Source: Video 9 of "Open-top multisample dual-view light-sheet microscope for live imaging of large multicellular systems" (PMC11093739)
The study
The authors built a light-sheet microscope that lights the sample from two sides and detects it from two opposing sides, with open-top chambers holding several samples at once. They use it for long-term live imaging of various organoids, gastruloids and Hydra.

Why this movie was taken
It is one of several showcase recordings of different sample types. It shows two mouse parotid salivary gland organoids, side by side, one per panel. No perturbation is mentioned. Both express H2B-mCherry (magenta), a fluorescent histone that marks chromatin and so shows the nuclei. Each frame is a maximum intensity projection of a 3D stack, so nuclei at different depths overlap in the picture. The printed clock (hh:mm:ss) runs from 00:00:00 to 74:30:00; with about 150 frames this suggests one frame every 30 min (inferred). Scale bar 50 µm.

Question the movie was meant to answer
What happens to the overall form of each organoid and to its nuclei over about three days, and do the two organoids behave alike?

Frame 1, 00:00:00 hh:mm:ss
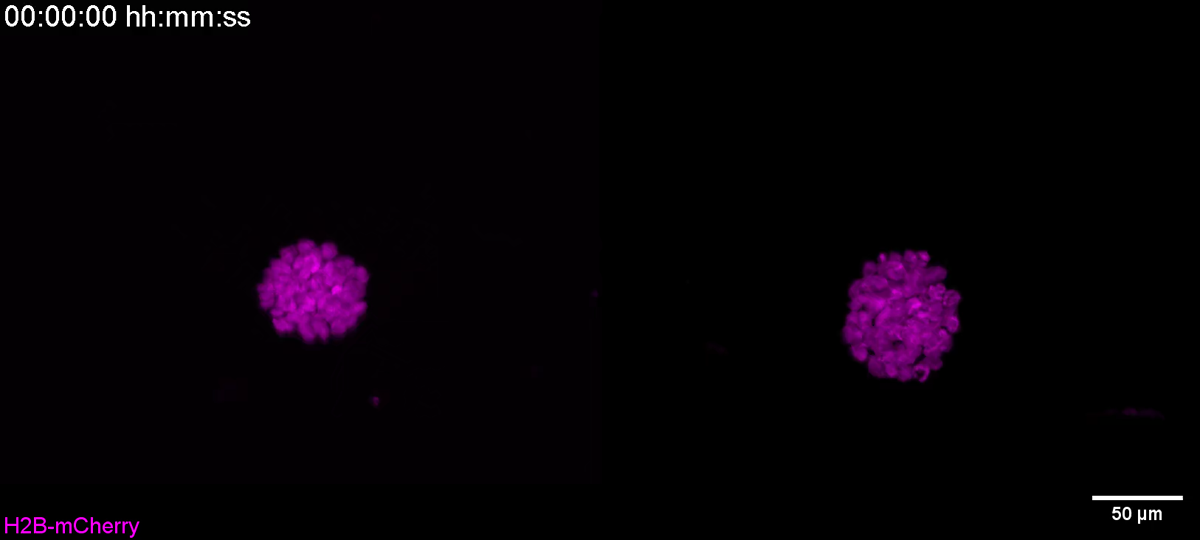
Salivary gland organoids are small epithelial colonies, usually grown in a basement-membrane-like gel from gland stem or progenitor cells. In other work, these cells divide, adhere through cadherin junctions and polarise against the matrix; some organoids open a fluid-filled lumen, while others stay solid or form buds that resemble the acini and ducts of the gland. Overall form therefore reflects a balance between proliferation, cell loss, adhesion, matrix resistance and any fluid pumped inside. H2B-mCherry sits in the nucleosomes, so it reports nuclear position, chromatin compaction and mitosis, but not membranes, lumen or cell identity. Over three days, the recording can show whether two untreated organoids grow, reshape and divide in step.

Both organoids begin as compact, multicellular, unbranched clusters. The left one is nearly round, about 60 µm across; the right one is slightly larger and elongated, roughly 65 by 75 µm. Each holds many dozens of closely packed nuclei, whose rounded outlines give the edge a knobbly look, as expected of a coherent epithelium. A few small, brighter nuclei may have condensed chromatin, from mitosis or death, but overlap in the projection could also brighten them. For the same reason, a central lumen can be neither seen nor excluded.

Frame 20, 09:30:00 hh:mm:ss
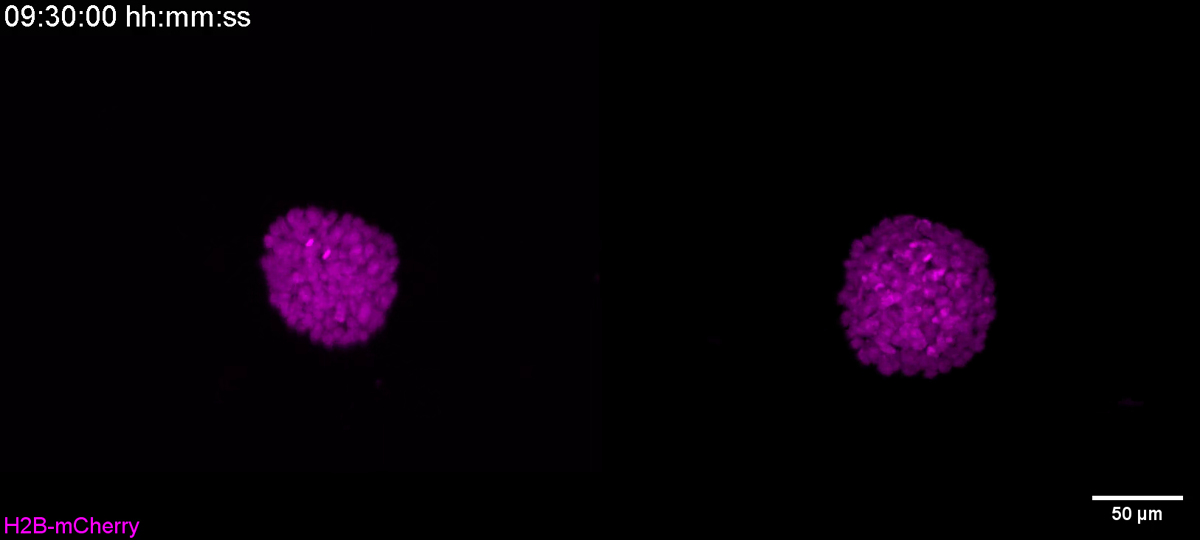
Both organoids are growing, with cell division contributing. The left widens from about 60 to 75-80 µm, slowly for the first 3 h and then faster; the right expands more steadily to nearly 90 µm and loses most of its elongation. Nuclei remain packed in a coherent cluster without buds, so adhesion and surface tension are probably rounding the epithelium as it enlarges.

The tissue is far from static inside that steady outline. The arrangement of nuclei is often hard to recognise from one frame to the next in either organoid, so within 30 min cells exchange neighbours, roll in and out of view as the cluster turns, or both; the projection does not separate these.

Paired, parallel bars of bright H2B-mCherry in the left organoid at 09:30 look like separating chromosome sets in anaphase. Similar pairs appear earlier, in the left at 08:00 and in the right at 05:00 and 06:30. Each is probably a separate division, because anaphase lasts only minutes.

If growth is similar in depth, each volume has slightly more than doubled in 9.5 h, fast for proliferation alone given typical mammalian cell cycles. Cell enlargement or fluid entering a lumen may contribute, but a nuclear projection cannot distinguish these.

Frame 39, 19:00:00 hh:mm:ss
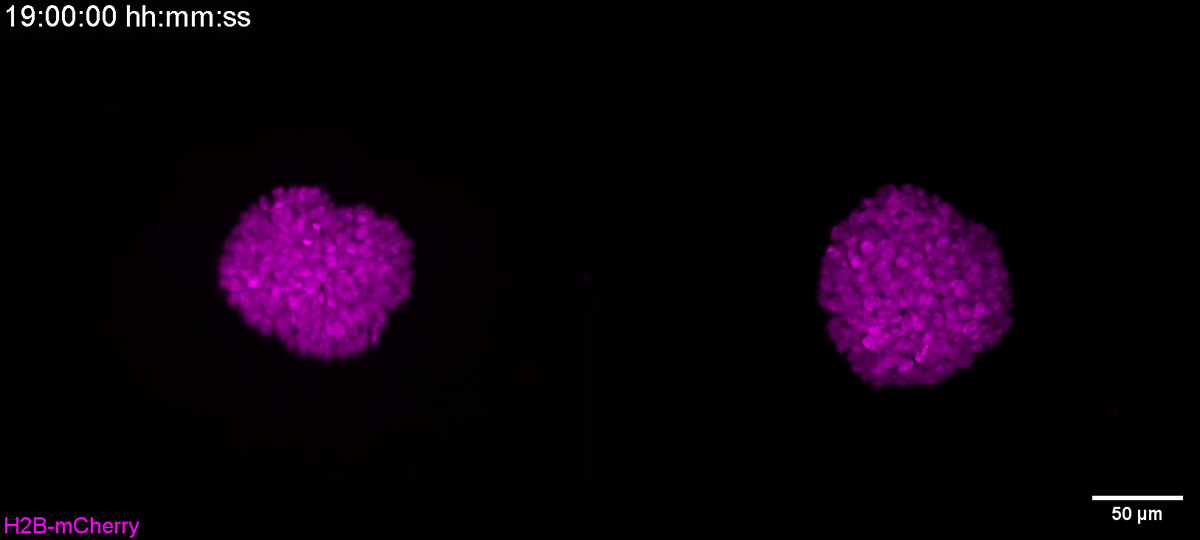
The two organoids keep growing but now diverge in form: the left one is becoming lobed while the right one stays a broad, fairly smooth mass. The left organoid widens from about 75 to 108 µm and nearly matches the right, which reaches roughly 107 by 113 µm.

The left epithelium becomes angular from 11:00. A small bulge on its left flank at 14:00 merges back into the outline by 16:00, but a dip along the top persists and sharpens into a cleft by 19:00, with a lobe on either side. Rounding by surface tension is therefore no longer dominant there. Faster outgrowth of the flanking cells, local matrix resistance or actomyosin contraction could each hold the cleft back. In embryonic salivary glands, clefting begins branching, but one shallow indentation does not yet establish that.

Division continues: paired bright chromatin bars near the left cleft at 19:00 suggest anaphase, and a bright bar near the right organoid's lower edge may be a metaphase plate.

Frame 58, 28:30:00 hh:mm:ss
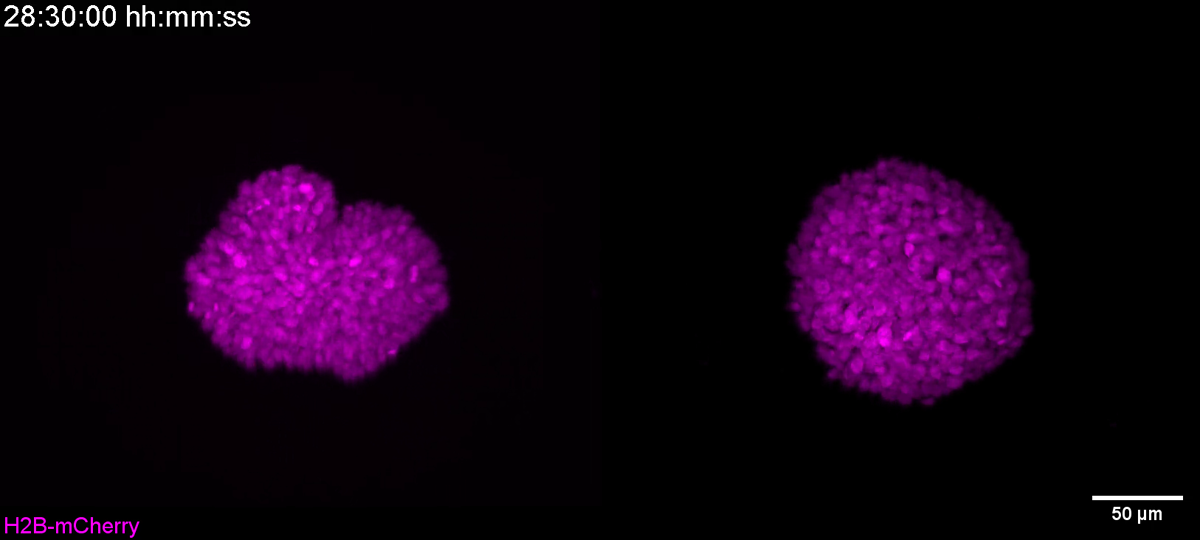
The two organoids now follow clearly different growth patterns: the left one deepens its cleft into distinct lobes, while the right one expands almost evenly into a sphere. The left organoid reaches about 143 by 118 µm and the right about 135 µm across. Nuclei still pack tightly over these larger surfaces, so proliferation must contribute substantially, although a hidden lumen remains possible.

The left cleft stays broad until about 24:00, then narrows and deepens as the upper lobe pushes outward. Tissue thickness beneath the cleft changes little, which favours outgrowth around a restrained base over deep inward folding. Matrix or contractile actomyosin could hold that base. The cleft's persistence strengthens the case for early budding, but cell fate is unknown. A slight indentation along the opposite edge at 28:30 is too new to call a second cleft.

Division continues in both: the right organoid's ring-shaped chromatin at 22:00 is probably a mitotic plate seen end-on, and paired bright chromatin masses in the left suggest anaphase.

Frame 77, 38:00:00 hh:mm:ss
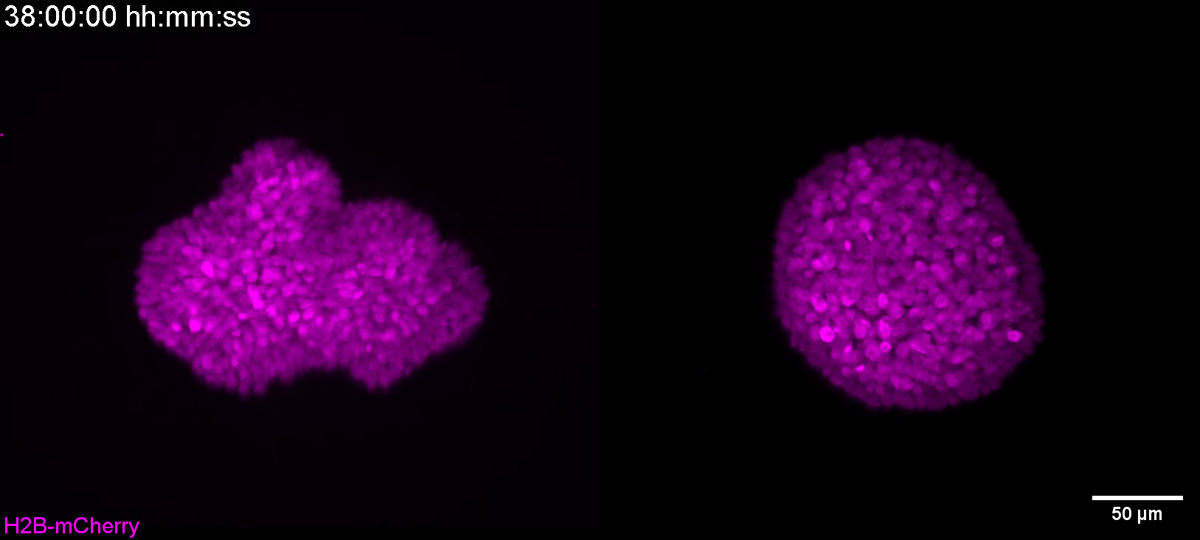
The left organoid is now branching outward in several directions, while the right one keeps inflating as a single smooth body. The left spans about 193 by 141 µm, up from 143 by 118 µm, but the tissue between its upper cleft and the opposite edge stays near 80-90 µm. Outgrowth around a restrained waist therefore still explains the lobes best. The opposite indentation has persisted and deepened into a second broad cleft. By 38:00 the upper lobe has a distinct shoulder, and a fresh notch appears on the right lobe; early budding is now well supported.

The right organoid grows more slowly, to roughly 150 µm, and its edge smooths. The spacing of its visible nuclei does not clearly change as its surface enlarges, so new nuclei must be filling the added area; simple stretching of a fixed set of cells around fluid would spread them apart. Fluid may still contribute, but no lumen is visible. Rim nuclei in the left lobes appear elongated perpendicular to the surface, suggesting taller, crowded cells. Bright chromatin pairs at 30:00 show that the right organoid is probably still dividing.

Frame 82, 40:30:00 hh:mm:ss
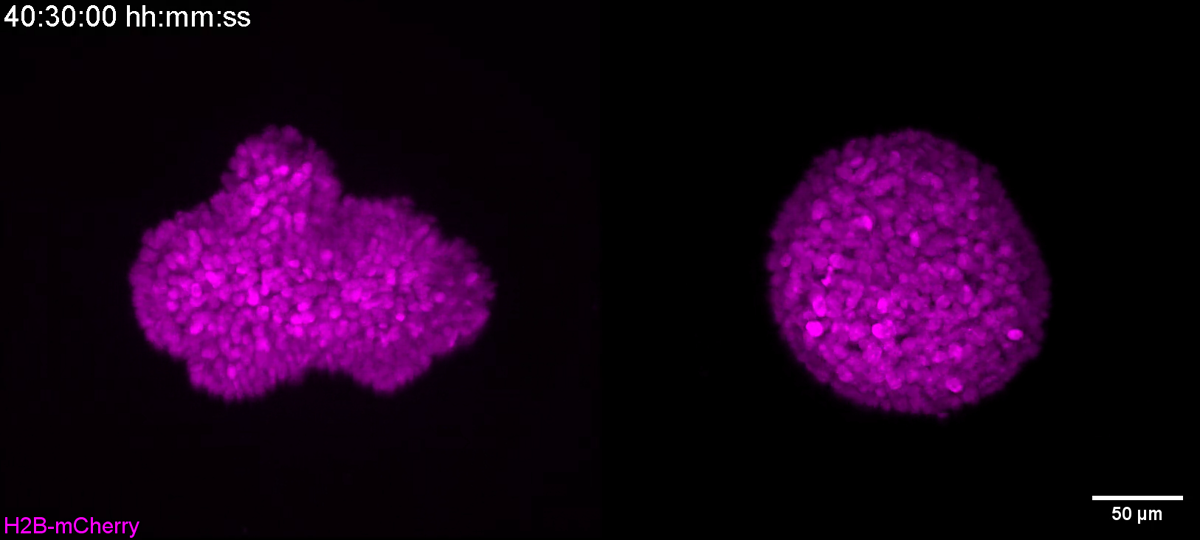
The left organoid is elongating its bud while the right one keeps inflating evenly. The upper lobe's tip advances about 7 µm in 2.5 h, but its width stays near 62 µm and the main waist changes little. Outgrowth is therefore directed along the bud, through local division, cell rearrangement or both. Its base is more sharply defined on the left shoulder, and a new notch on the lower left flank begins to set off another lobe, supporting continued branching.

The right organoid expands steadily from about 150 to 156 µm, only slightly faster than over the preceding hours. That is roughly 12% more volume if depth scales equally, a pace that division and cell growth could supply, so it does not by itself require fluid entry; no lumen is visible.

In the left organoid, a chromatin ring and a thin bar at 38:30 vanish or change within one frame, as expected of mitosis. Several bright nuclei, including one at the right organoid's rim, persist throughout, so they more likely reflect high H2B-mCherry or condensed, possibly dying cells than ordinary mitosis.

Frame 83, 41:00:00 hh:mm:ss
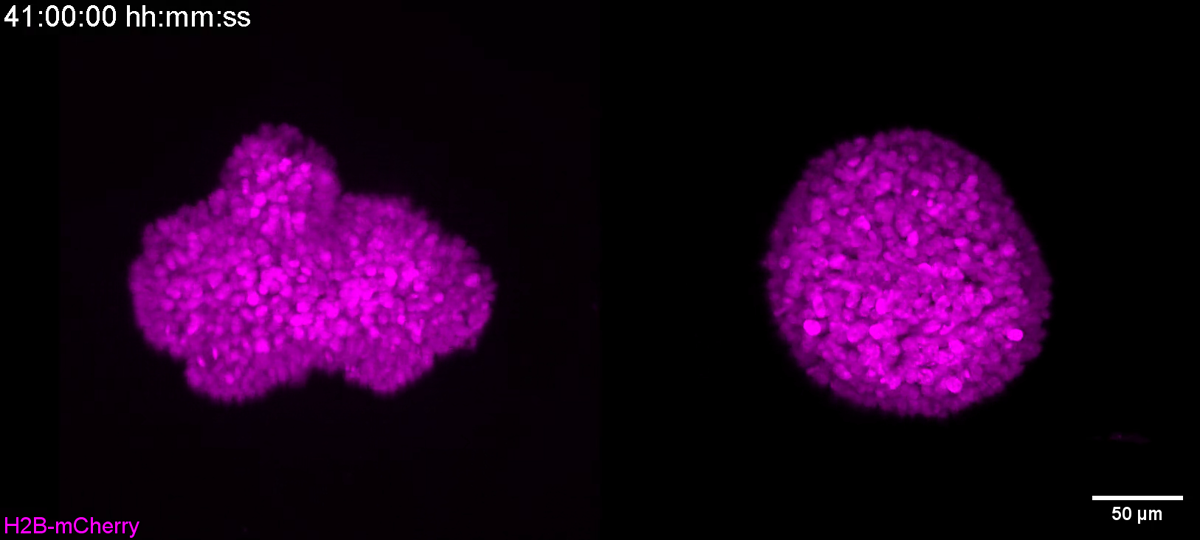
Neither organoid changes form appreciably in this half hour, so branching and inflation remain slow tissue-scale processes that build up over hours. The left organoid keeps its clefts, waist and lower lobes. Its bud tip moves outward by about 2 µm, in line with the earlier rate but too little to count as a separate step. The right organoid stays a smooth, single body close to 158 µm across.

H2B-mCherry brightens across both organoids at once. Separate tissues are unlikely to raise histone levels or condense chromatin together within 30 min, so this probably reflects illumination or display scaling, and brightness alone cannot indicate mitosis here.

Individual nuclei still turn over. In the right organoid, an irregular bright chromatin figure on the left flank is no longer recognisable, while two small compact bodies about 10 µm apart appear in the upper half. These could be separating chromosome sets or dying-cell fragments. The large bright nuclei near the rim and lower half persist, again arguing against ordinary mitosis.

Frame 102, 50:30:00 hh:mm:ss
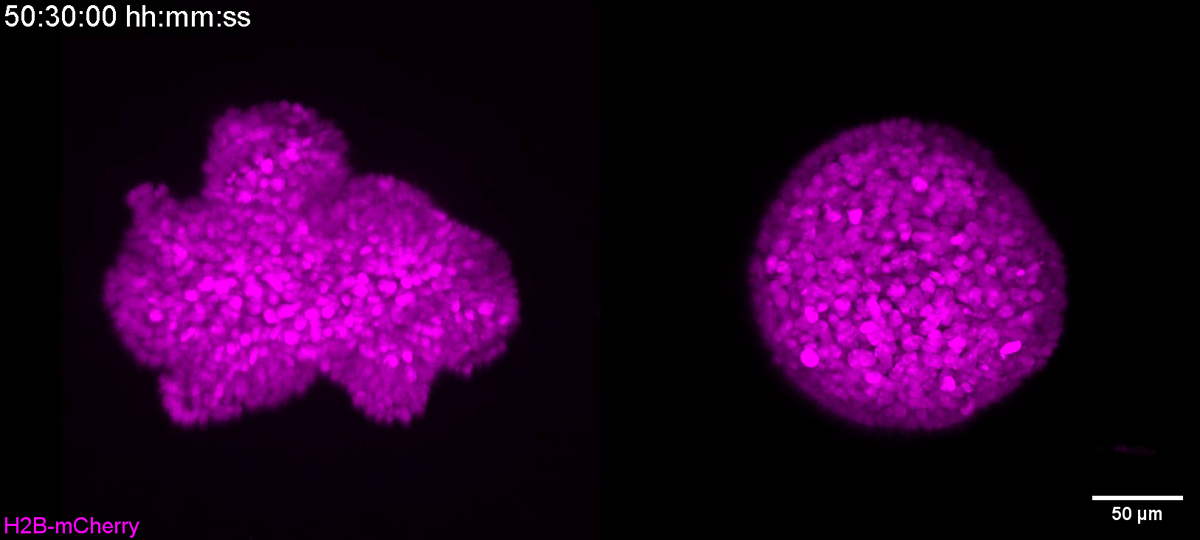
The left organoid is adding new branches as its existing lobes grow, while the right one still inflates as a single body, so the divergence widens. The left now spans about 230 by 180 µm, up from 203 by 153. Its upper bud, which had been mainly elongating, now swells from about 63 to 80 µm wide while its tip advances only 12 µm. The lower left corner extends outward by 46:00, the lower right lobe narrows into a finger-like bud, and a knob only a few cells wide emerges from the upper left shoulder after 46:00. Outgrowth is therefore starting at several tips, probably through local proliferation and rearrangement where matrix yields. The waist also thickens, to roughly 110 µm, so its restraint is incomplete.

Nuclei in both organoids now largely keep their arrangement between frames, shifting by only about 1-2 µm per hour in the left and 1 µm or less in the right, in contrast to the first 10 h. Cells have probably settled into a more stable epithelium, and branching proceeds without the early large-scale churning.

Larger, rounder nuclei stand out in the left organoid's central body, with narrower, crowded ones toward the lobes; this could reflect cell packing, state or viewing angle.

The right organoid reaches about 174 µm, expanding more slowly than before 40:30.

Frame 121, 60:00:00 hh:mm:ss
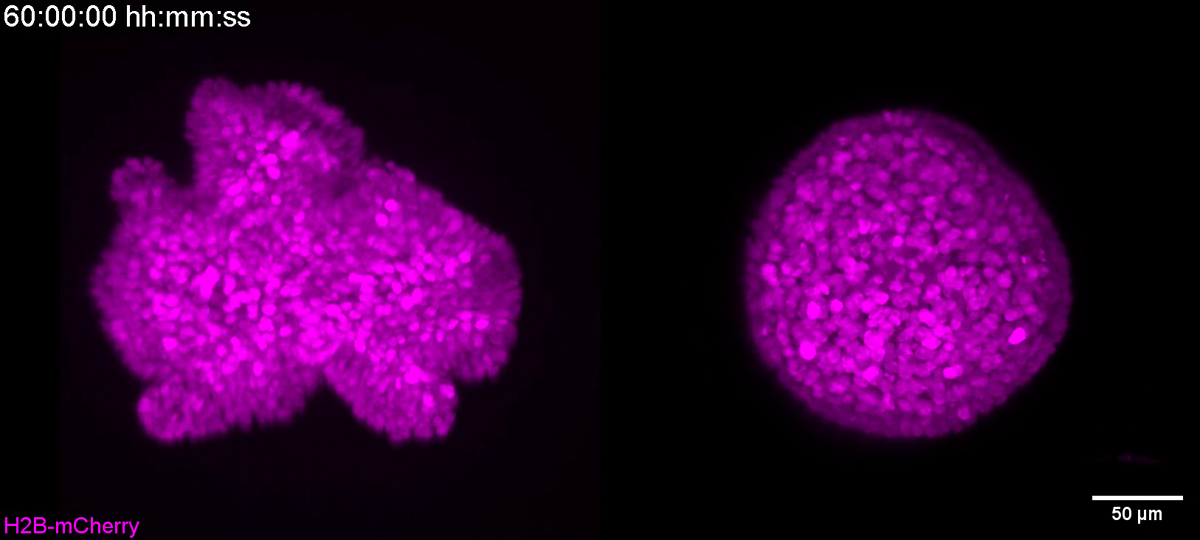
The left organoid is now refining and subdividing its branches more than widening its body, while the right one's inflation slows. The left grows from about 180 to 201 µm along the upper bud's axis but only from 230 to 238 µm across. Its upper bud broadens from 80 to nearly 97 µm, and a shallow notch splits the tip unevenly from about 53:30, an early hint of secondary branching. The upper left knob enlarges to nearly 30 µm while keeping a narrow neck, so local outgrowth at a restrained base still fits. Branching is not purely additive: a small knob beside the lower right finger at 55:00 appears absorbed by 57:00, leaving a broader lobe.

A ring of nuclei near the lower cleft, visible from 57:00, may be a fold or a bud seen end-on.

The right organoid reaches only about 181 µm, roughly 12% more volume if depth scales equally, against about a third over the previous 10 h. Fewer divisions, slower fluid entry or greater matrix resistance could explain this.

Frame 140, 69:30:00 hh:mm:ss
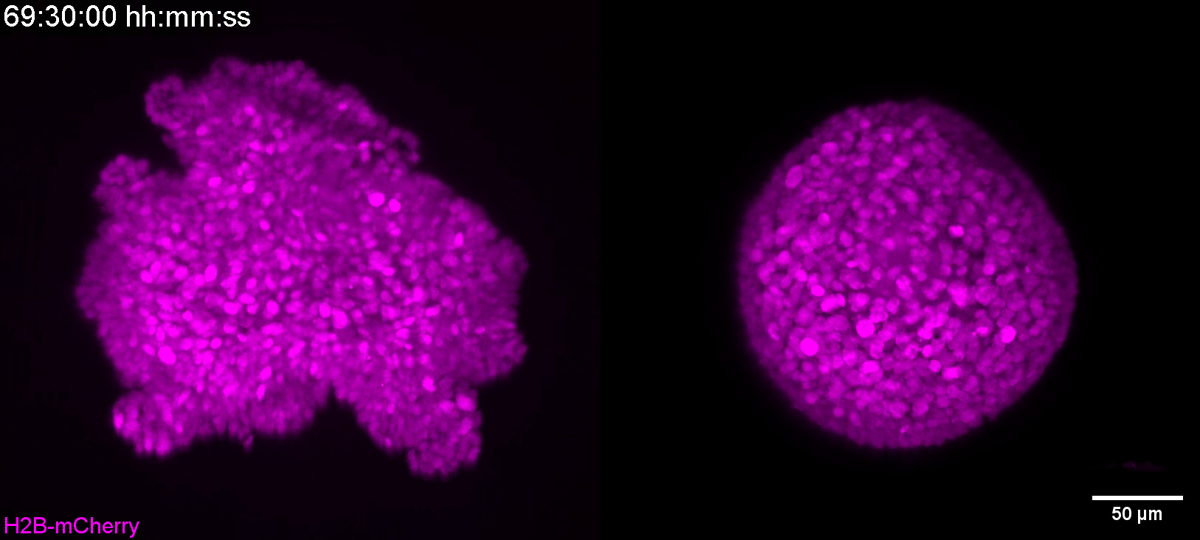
The left organoid is ramifying at its tips: existing branches elongate and sprout smaller knobs, while the right one has almost stopped enlarging on its own. The left grows from about 200 to 230 µm along the upper bud's axis but only to about 248 µm across. Its upper bud spreads from 97 to roughly 130 µm. A knob overhangs its left side after 63:00, and its right side reaches over or against the neighbouring lobe by 66:30, hiding that cleft; projection cannot distinguish overlap from fusion. The lower buds lengthen and their necks sharpen, and small bumps appear along the right flank. Repeated outgrowth at the edge supports tip-based branching.

The ring of nuclei near the lower cleft is lost by 65:00, so it was a transient fold or arrangement, or became covered by other cells.

The right organoid widens by only about 1 µm between 60:00 and 68:30. Then, from 68:30 to 69:30, the nuclei of both organoids spread apart by about 2.5% in every direction, taking the right from about 182 to 188 µm wide. Two separate tissues are unlikely to swell in step from within; a shared change in medium or osmolarity, or an optical change in scale or focus, is more likely. Brief bright chromatin figures are also scarcer than at 42-50 h, which fits fewer divisions, though not every such figure is a mitosis. The right organoid's large bright nuclei still endure.

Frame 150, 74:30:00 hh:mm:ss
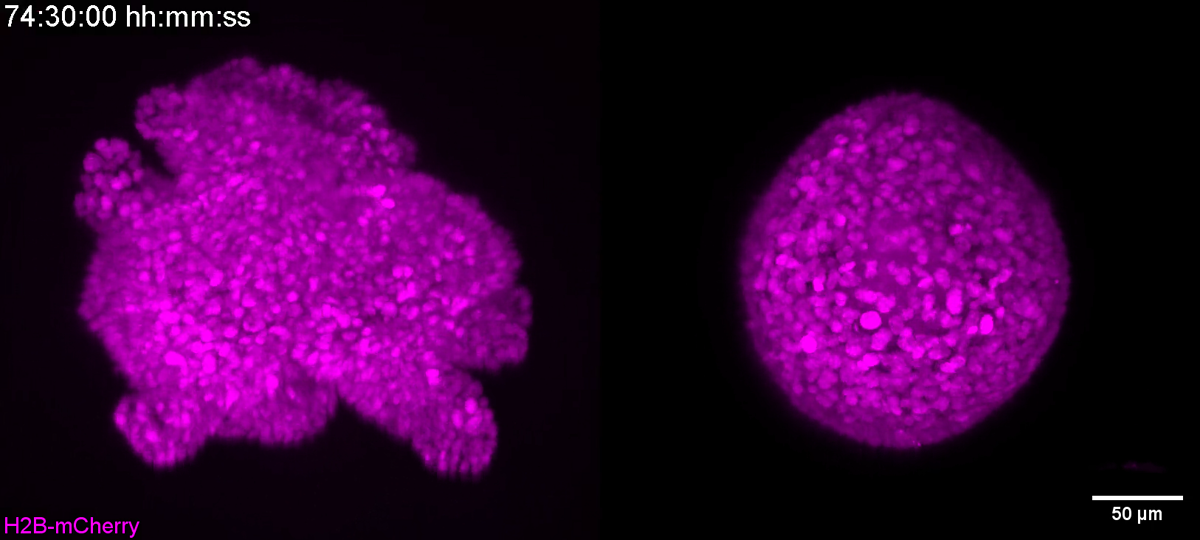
The left organoid is sharpening its tips with almost no net spread, while the right one loses the width it gained an hour or two earlier and ends slightly elongated. The left stays near 250 by 233 µm, but its upper left knob swells and pushes outward, mostly after 72:00, to roughly 35 by 50 µm. Its nuclei surround darker gaps from about 72:00, then look scattered by 74:30. A small lumen or loosening cell contacts could explain this; a nuclear marker cannot decide. From the cleft beside the knob, a line of aligned nuclei extends inward from 73:00, probably a surface crease or the edge of an overlapping lobe. The lower right finger extends a little, and a deeper notch now separates the right-flank lobe.

The right organoid lengthens from about 192 to 197 µm by 71:30, then narrows from about 187 to 182 µm by 72:30, back to its width before the sudden joint expansion, while its nuclei draw closer together. The left does not shrink with it, so this reversal is specific to the right organoid: uneven tension, matrix constraint or fluid loss could each cause it. Near its centre a hazy patch with few sharp nuclei becomes conspicuous. This could be a thin wall over a cavity, or a cap lying out of focus or outside the imaged depth, so it hints at a lumen without showing one.

Over three days, the two organoids share early growth but not morphogenesis: one branches, the other remains a single rounded body.

